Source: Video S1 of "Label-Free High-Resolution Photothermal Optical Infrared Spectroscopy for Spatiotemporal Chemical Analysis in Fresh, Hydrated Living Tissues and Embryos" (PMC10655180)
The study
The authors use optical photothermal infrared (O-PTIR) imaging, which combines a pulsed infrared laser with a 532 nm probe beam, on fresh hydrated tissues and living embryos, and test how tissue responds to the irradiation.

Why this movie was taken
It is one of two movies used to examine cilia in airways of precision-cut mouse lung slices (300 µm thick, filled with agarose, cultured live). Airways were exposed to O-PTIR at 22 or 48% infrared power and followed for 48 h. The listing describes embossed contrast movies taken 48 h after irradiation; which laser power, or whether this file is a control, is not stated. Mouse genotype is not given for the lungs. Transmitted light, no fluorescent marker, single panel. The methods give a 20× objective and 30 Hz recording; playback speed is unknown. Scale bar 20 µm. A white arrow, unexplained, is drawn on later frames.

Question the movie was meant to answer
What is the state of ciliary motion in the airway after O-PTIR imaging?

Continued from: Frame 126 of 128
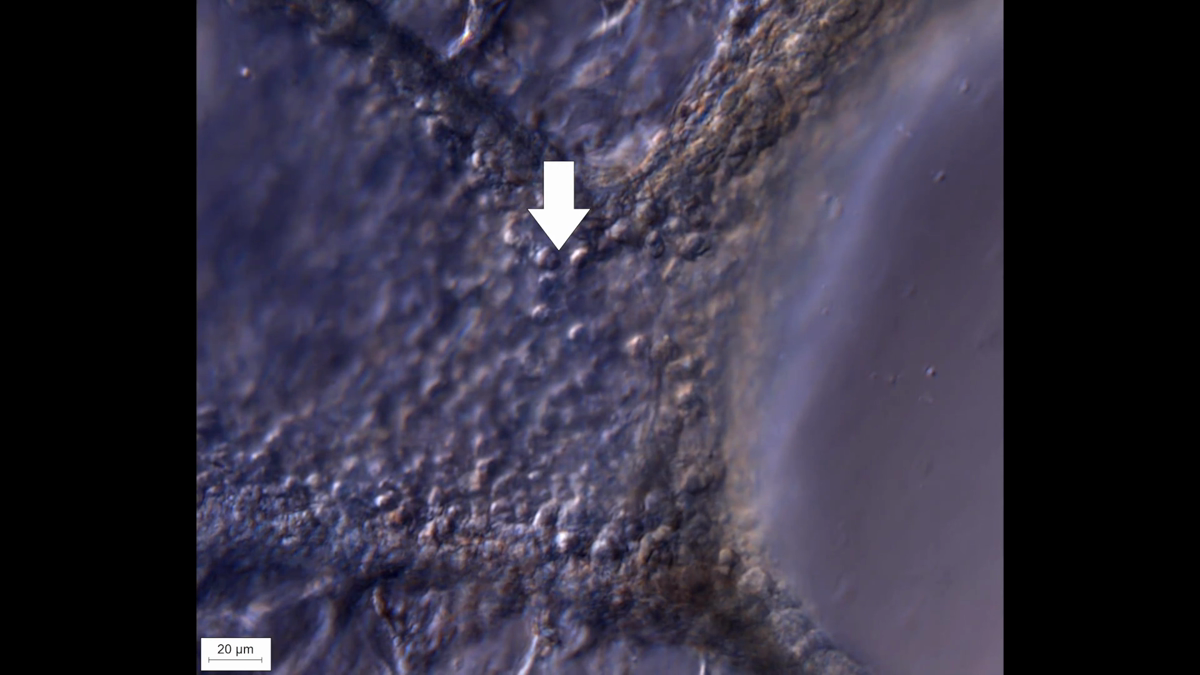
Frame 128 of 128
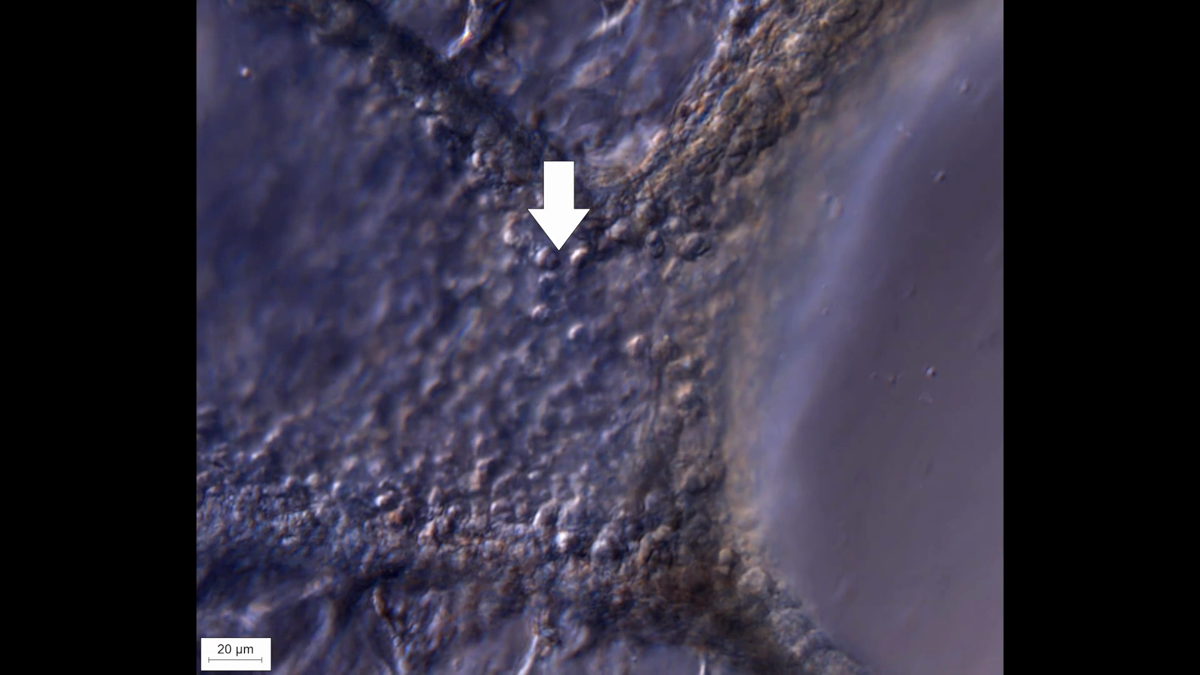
The airway epithelium ends the movie still active. The trailing cells below the arrow, the left-hand cell at its tip and the steady site along the foot of the carpet change shading even over this last short step, while cell bodies, fibres and specks stay in place.

Over about 4.2 s, if frames are consecutive at 30 Hz, the epithelium behaves as an attached sheet with scattered patches of continuing, locally rhythmic motion, most simply explained by beating cilia. The arrow points at one of the most active groups and probably marks it for that reason. Dead cells can stay attached, but they should not sustain a rhythm that depends on ATP, so the moving patches also suggest that some cells are alive. The rest of the lining is untested for survival, and beat rate and transport remain uncertain. Without the laser power or a matched control, preserved motion shows tolerance of O-PTIR only if this airway was in fact irradiated.

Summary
An airway lining clears mucus when multiciliated cells burn ATP to power dynein, which bends their cilia, while junctions and matrix hold the cell bodies nearly fixed. This movie shows a mouse lung slice, reportedly 48 h after irradiation if it is not a control. A carpet of rounded apices, probably airway epithelium seen partly face-on, lies between thicker walls, with wavy fibres where two walls meet.

From frame 1 to frame 128, about 4.2 s if recorded consecutively at 30 Hz, the cells keep their places and neighbours. I saw no blebbing, detachment or wall narrowing. Yet more than a dozen patches, a few to about 11 µm across, flicker from the first step to the last. The most active are the row of small cells trailing from the arrow's tip and a larger rounded cell beyond it; others lie in the carpet and along its foot. Fibres, alveolar strands and most of the carpet do not flicker this way. The arrow appears by frame 2 and is solid by frame 16 (0.5 s). The activity does not fade.

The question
Cilia are probably still beating on some cells. The flicker returns to the same patches, stands well above change in equally sharp stationary tissue, and runs at different rates in different places. One site along the foot of the carpet cycles steadily at about 5.4 per second and another at about 7; part of the row at the arrow favours about 8.6. A shared vibration would drive all sharp edges together, although it may contribute to the small 9-per-second tremor of the right-hand arrow-tip cell. Individual cilia are not resolved, so beating is an inference, strongest at the steady sites; the large cell wobbles irregularly and may be jostled by its neighbours.

The rates are not secure. Mouse tracheal cilia beat about 18 times per second at 37 °C and 13 at room temperature (PMC4199259), and recording at 30 frames per second significantly impaired measurement of airway beat frequency (PMC9178357). Beats faster than 15 per second would appear slower here. The movie does not show mucus transport or the fraction of cilia still working. The paper's companion movie is not identified as a control, so without the laser power, a pre-exposure recording or a matched control, no harm or safety of O-PTIR can be assigned.

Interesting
Bright, rounded cells near the arrow and along the foot of the carpet are where much of the flicker sits. They could be ciliated cells, bulging club cells moved by ciliated neighbours, immune cells or injured cells being extruded. I am confident in the local motion, but not in the identity of each cell. Staining for acetylated tubulin (cilia), CC10 (club cells), CD45 (immune cells) and cleaved caspase-3, matched to a recording at 200 frames per second or more, would separate these.

Two cells of the trailing row tend to brighten in step, while the gap between them follows its own course. They may be coupled through fluid or contact. Confidence is moderate for the shared timing and low for the cause. Faster recording before and after raising fluid viscosity would test fluid coupling.

Specks in the smooth space jitter by less than 0.1 µm, suggesting that they are held in gel or stuck to a surface. If the airway lumen is also gel-filled, cilia could beat without clearing anything. Confidence is moderate for immobilization and low for any ciliary effect. Tracking added beads, and comparing beat frequency in gel-filled and cleared airways, would test both.

